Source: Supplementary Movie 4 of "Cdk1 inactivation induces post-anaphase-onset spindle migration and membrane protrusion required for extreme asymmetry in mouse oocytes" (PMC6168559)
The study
The authors film live mouse oocytes (B6CBAF1 females, surrounding cells removed) during the first meiotic division, at high time resolution, to follow the spindle, chromosomes and cell membrane and ask how the small polar body is formed. Other experiments use inhibitors; this oocyte is untreated.

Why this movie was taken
It is an untreated control for how the oocyte membrane behaves relative to the metaphase spindle and chromosomes. Single panel: brightfield image of the oocyte merged with a maximum projection of the fluorescence (stack of about 50 µm, 3.5 µm steps). Green is SiR-Tubulin (microtubules, spindle); red is H2B-RFP (chromosomes), which looks yellow where it overlaps green. One frame every 5 min; printed clock is hh:mm, 00:00 to 07:55, counted from 6 h after germinal vesicle breakdown (entry into meiosis I). No scale bar is given.

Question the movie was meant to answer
What do the spindle and chromosomes do over these hours, and does the shape of the nearby membrane change or not?

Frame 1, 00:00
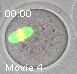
This mouse oocyte is in meiosis I with a bipolar spindle already assembled and its chromosomes gathered at the equator, a metaphase-like state. SiR-Tubulin shows a barrel of microtubules with broad poles, typical of mouse oocytes, which build spindles without centrioles, from many microtubule-organizing centres. H2B-RFP marks the paired homologous chromosomes as a compact band across the middle, with no sign of separation.

The division ahead must be very unequal, so that the egg keeps nearly all its cytoplasm and discards one chromosome set in a tiny polar body. In other work, actin carries the spindle toward the cortex, and once chromatin is near enough its Ran-GTP signal activates Arp2/3 in the cortex (PMC6959240). Anaphase waits until the spindle checkpoint is satisfied and APC/C triggers securin and cyclin B destruction, which frees separase and lowers Cdk1 activity.

Here the spindle is already off-centre and lies obliquely, about 40 degrees off the radius in projection, with one pole close to the membrane and the chromosome band centred about half an oocyte radius deep. One frame cannot say whether it migrated or formed there, and projection hides any depth offset. The membrane beside that pole remains smoothly rounded within the zona pellucida, with no bulge. The test is whether this proximity alone deforms the membrane, or whether shape changes only with a later cell-cycle step.

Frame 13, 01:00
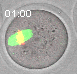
The oocyte holds in metaphase of meiosis I, with its spindle about the same length as an hour ago. The whole spindle slides slowly sideways beneath the cortex, by about 7 degrees of the oocyte's circumference. Its axis comes slightly closer to the radius, and the small gap between the outer pole and the membrane narrows a little. The chromosomes gain hardly any depth, so this is not yet clear migration toward the cortex.

The chromosomes are less static within the spindle. The H2B-RFP band roughens and changes width, at one point projecting toward the outer pole, then looks tight again at the end; that narrowing barely exceeds the earlier fluctuations, and no two sets separate. Probably the paired homologues are being pulled back and forth as kinetochore attachments form and are corrected, which in other mouse oocyte work takes hours. Persistent alignment fits high Cdk1 activity and intact cohesin, but neither is measured here.

The membrane next to the pole stays smooth and round, so an hour of close apposition has not been enough to deform it visibly.

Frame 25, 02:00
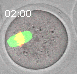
The oocyte stays in metaphase I, and its chromosomes are still moving about the equator rather than settling into a tighter plate. The H2B-RFP band, narrow at the start of this hour, broadens again, and late on a portion extends toward the outer pole. The band remains one connected mass, so this is not anaphase. More likely a few homologue pairs are oscillating or having their kinetochore attachments corrected, although rotation of the plate relative to the projection could also widen it. The tightness at 01:00 was therefore a passing state, not a step toward division.

The SiR-Tubulin spindle keeps nearly the same length and the same direction in the cell, but it creeps a few degrees further along the cortex, so its axis now lies only about 26 degrees off the local radius, its most pole-first position so far. The outer pole remains within about 4% of an oocyte radius of the membrane, with fluctuations but no steady outward gain, and the chromosomes stay at the same depth. Even with the pole this near, the adjacent membrane stays smoothly curved, strengthening the case that pole proximity alone does not produce a bulge.

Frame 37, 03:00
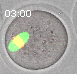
The metaphase I spindle is turning as a unit, changing its orientation without dividing. Over the hour its long axis swings by roughly 20 degrees in projection: the outer pole slides along the membrane and the inner pole sweeps around, leaving the spindle more oblique to the radius, about as oblique as at the start. The chromosomes rotate with the microtubules, so the whole apparatus is probably being moved by cytoplasmic or cortical forces. Granules in the deeper cytoplasm drift around the cell in the same sense by several degrees, while those near the cortex hardly move. A slow cytoplasmic flow could carry the spindle, or the turning spindle could drag the cytoplasm. Actin flow or uneven actin pushing could drive either, but actin is not visible.

The chromosome mass ends modestly closer to the cortex, while the outer pole gains no ground. The spindle also looks slightly shorter, perhaps from a little tilt out of the plane. Midway, H2B-RFP projections extend toward both poles, then retract into a compact band, consistent with continuing bivalent movements rather than anaphase.

The membrane keeps its smooth curve throughout, so neither spindle rotation nor this modest chromosome approach visibly deforms it.

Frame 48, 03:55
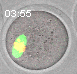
The metaphase I spindle keeps turning in the same direction, so the swing noted at 03:00 was the start of a sustained rotation. Its axis turns by roughly another 25 degrees in projection, faster after about 03:35, and now lies more along the cortex than across it. The outer pole slides along beneath the membrane at a similar distance, and the chromosomes, carried with the spindle, gain little or no depth toward the cortex. This looks like reorientation rather than migration, probably driven by uneven cortical or cytoplasmic forces. A pole-first approach is usual in mouse meiosis I, so this oblique position may be temporary.

The homologues remain unsettled: the H2B-RFP band becomes ragged and a lump pushes toward the inner pole. Without a matching set moving the other way, this is more likely one or a few bivalents off the plate than anaphase, and tilt could exaggerate it.

Beside the spindle, the membrane stays smoothly curved, with no bulge or flattening, even with more of the spindle's side facing it.

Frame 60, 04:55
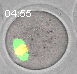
The metaphase I spindle has turned almost parallel to the cortex. Its axis sweeps about another 45 degrees in projection in the same direction, more than half of it in the first 25 minutes and then more slowly. Its centre slides about 11 degrees further beneath the membrane while the middle of the chromosome band stays at nearly the same depth. The former inner pole swings toward the membrane and the former outer pole retreats from it, so this is rotation and sliding without net inward or outward migration, probably driven by uneven actin-based or cytoplasmic forces. If the homologues separated now, neither set would be clearly nearer the cortex, so a pole-first approach would need further turning.

The H2B-RFP lump near the inner pole merges back into the band by about 04:15, supporting the reading of stray bivalents rather than anaphase. The band stays thick and ragged but undivided, with chromosomes reaching the spindle's sides, the outermost now about a fifth of an oocyte radius from the membrane.

The membrane forms no bulge, but it is no longer perfectly round. From about 04:00 a faint shoulder, with a slightly flattened stretch beyond it, appears beside the pole leading the slide and persists. It departs from the local curve by only about 2% of the oocyte radius. This could be a weak cortical response to the nearby spindle and chromatin, or a change in how the curved surface crosses the focal plane; it is not a protrusion.

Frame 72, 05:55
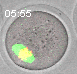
The metaphase I spindle keeps sliding along the cortex as it turns. Its axis swings roughly another 28 degrees in projection, slowly at first and about twice as fast in the last 40 minutes, while its centre slides about 13 degrees further beneath the membrane. Because the motions largely offset each other relative to the curved surface, the spindle remains close to parallel with the cortex, although the formerly inner pole ends nearer the membrane and the other deeper. The chromosomes gain essentially no ground outward, so an uneven push or flow around the spindle, perhaps actin-driven, fits better than directed migration.

The H2B-RFP mass stays in one piece, with bivalents still protruding from the spindle's flank, so anaphase has not begun. The spindle looks slightly longer, with the chromosomes nearer the deeper pole. That may be real asymmetry, or only a change in tilt.

The faint shoulder in the membrane persists beside the deeper pole's half of the spindle, still only about 2 to 3% of the oocyte radius, with the contour slightly flattened beyond it. It neither sharpens nor pushes outward, so sliding and rotation still produce no protrusion.

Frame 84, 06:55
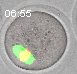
The metaphase I spindle stops turning. Its axis creeps on by about 4 degrees until 06:25, then swings back by about 6, so the previous hour's rotation did not lead to a pole-first approach. Its slide beneath the membrane also slows and ends, and the deeper cytoplasmic granules that had been drifting the same way stop or edge backward. The spindle and its surrounding cytoplasm therefore lose their motion together, probably because the driving forces weakened or came into balance. The backward swing brings the two poles to nearly equal depth, so the spindle lies almost exactly parallel to the cortex, and the chromosomes make no net approach.

The bivalents look somewhat better aligned. The H2B-RFP projections toward the deeper pole retract by about 06:25, and the band is narrower, although it still sits off-centre, toward the pole that had been deeper. This would fit kinetochore attachments being corrected, but earlier tight bands loosened again, and no sets have separated. At about 13 h after germinal vesicle breakdown, anaphase is late: another untreated oocyte in this study entered it at about 7 h 20 min. A prolonged checkpoint delay is possible but untested here.

The slight membrane shoulder and flattening remain beside the spindle, now facing the chromosomes more directly, but do not grow, so prolonged nearness during metaphase still produces no protrusion.

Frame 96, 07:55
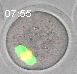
The oocyte ends the movie still in metaphase I, about 14 h after germinal vesicle breakdown. Its spindle holds nearly the same orientation and depth relative to the cortex, with both poles about equally far from it, and the whole cell drifts slightly, carrying the spindle with it, so the rotation has effectively stopped. The H2B-RFP mass stays undivided and ragged, nearer one pole, with bivalents protruding from the inner flank, so the alignment noted at 06:55 has not advanced. Unresolved attachments may be sustaining the checkpoint; SiR-Tubulin, a taxane-based probe, or imaging stress could also delay anaphase.

The membrane facing the spindle forms no bulge. Its faint shoulder persists opposite the chromosomes, with a flattened stretch beyond it near one pole, but it stays at about 2% of the oocyte radius through the hour. A weak cortical response is possible, but nothing develops into a protrusion.

Across nearly eight hours, then, a nearby metaphase spindle did not make the membrane protrude. Depth is unlikely to be the reason: the chromosome mass is now centred about 0.4 of an oocyte radius from the membrane, closer than the roughly 0.55 to 0.6 seen in two other oocytes of this study just before they formed protrusions. This fits a requirement for anaphase onset, perhaps through falling Cdk1 activity, although without anaphase this oocyte cannot test it directly.

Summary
In meiosis I, a mouse oocyte must bring its spindle near the cortex, separate homologues and discard one set in a small polar body. In other work, actin moves the spindle, chromatin's Ran-GTP signal activates Arp2/3 in the nearby cortex (PMC6959240), and APC/C triggers anaphase once the spindle checkpoint is satisfied. This oocyte stays in a metaphase-like state from 00:00 to 07:55. Its spindle begins off-centre and oblique, one pole near the membrane. It slides beneath the cortex from the start, by about 65 degrees of the circumference in all, and from about 02:00 to 05:55 it also turns through roughly 120 degrees in projection, fastest around 04:00, becoming nearly parallel to the cortex by 04:55. After about 06:25 both motions end and the two poles settle at similar depth. The chromosome mass moves from about 0.48 to 0.39 of an oocyte radius from the membrane, nearly all of it by 03:55, and repeatedly tightens and becomes ragged, probably as attachments are adjusted, but never divides. No protrusion forms; from about 04:00 the nearby membrane shows only a faint shoulder and flattening. Uneven actin-driven forces probably turn the spindle, but actin is not labelled.

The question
Over these hours the spindle rotates and slides while the chromosomes remain one unseparated mass, and the nearby membrane does not protrude. The movie answers this clearly at its resolution. The 00:00 and 02:00 frames show a smooth contour beside a close pole; 03:55 shows it beside an oblique spindle. By 04:55 a slight shoulder with a flattened stretch lies beside the leading pole, and it persists to the end at about 2% of the oocyte radius, against about 15% or more in a genuine protrusion in this study. Why polar-body protrusion starts is only partly addressed: metaphase proximity was insufficient here, consistent with a need for anaphase onset, but no anaphase occurs. Insufficient closeness is an unlikely excuse, because two other oocytes protruded from chromosomes that had lain deeper, about 0.55 to 0.6 of a radius from the membrane. Projection still hides depth.

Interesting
First, the spindle turned through more than a right angle with modest net approach. The formerly inner pole was briefly the nearer one, around 05:55, before the depths evened out. Deeper cytoplasmic granules drifted slowly the same way and stopped at about the same time. Either a flow carried the spindle or the spindle dragged the cytoplasm. The DMSO control in this study also turns from pole-first toward parallel, so a long metaphase may commonly end this way. Rotation is fairly certain; its cause is unknown. Imaging F-actin and cytoplasmic flow in 3D, with acute Arp2/3, formin or myosin inhibition, would test this.

Second, anaphase had not begun about 14 h after germinal vesicle breakdown, and the chromosomes were still ragged; another untreated oocyte here reached anaphase at about 7 h 20 min. Persistent attachment errors may hold the checkpoint, since even one bivalent can keep it active in mouse oocytes (PMC3220673); SiR-Tubulin or light stress could also delay division. The delay's cause is uncertain. Mad2 and cyclin B reporters, Mps1 inhibition, and controls with less probe or light would separate these possibilities.

Third, the faint shoulder appeared beside the spindle after the chromosomes had come closer, and later faced them. It might be weak chromatin-induced cortical remodelling that stops short of protrusion, or a focal effect of a curved surface. Confidence is low; a membrane marker with F-actin imaging in 3D would decide. The chromosomes also sat nearer one pole from 05:55 onward, which could reflect unequal half-spindles or merely tilt.

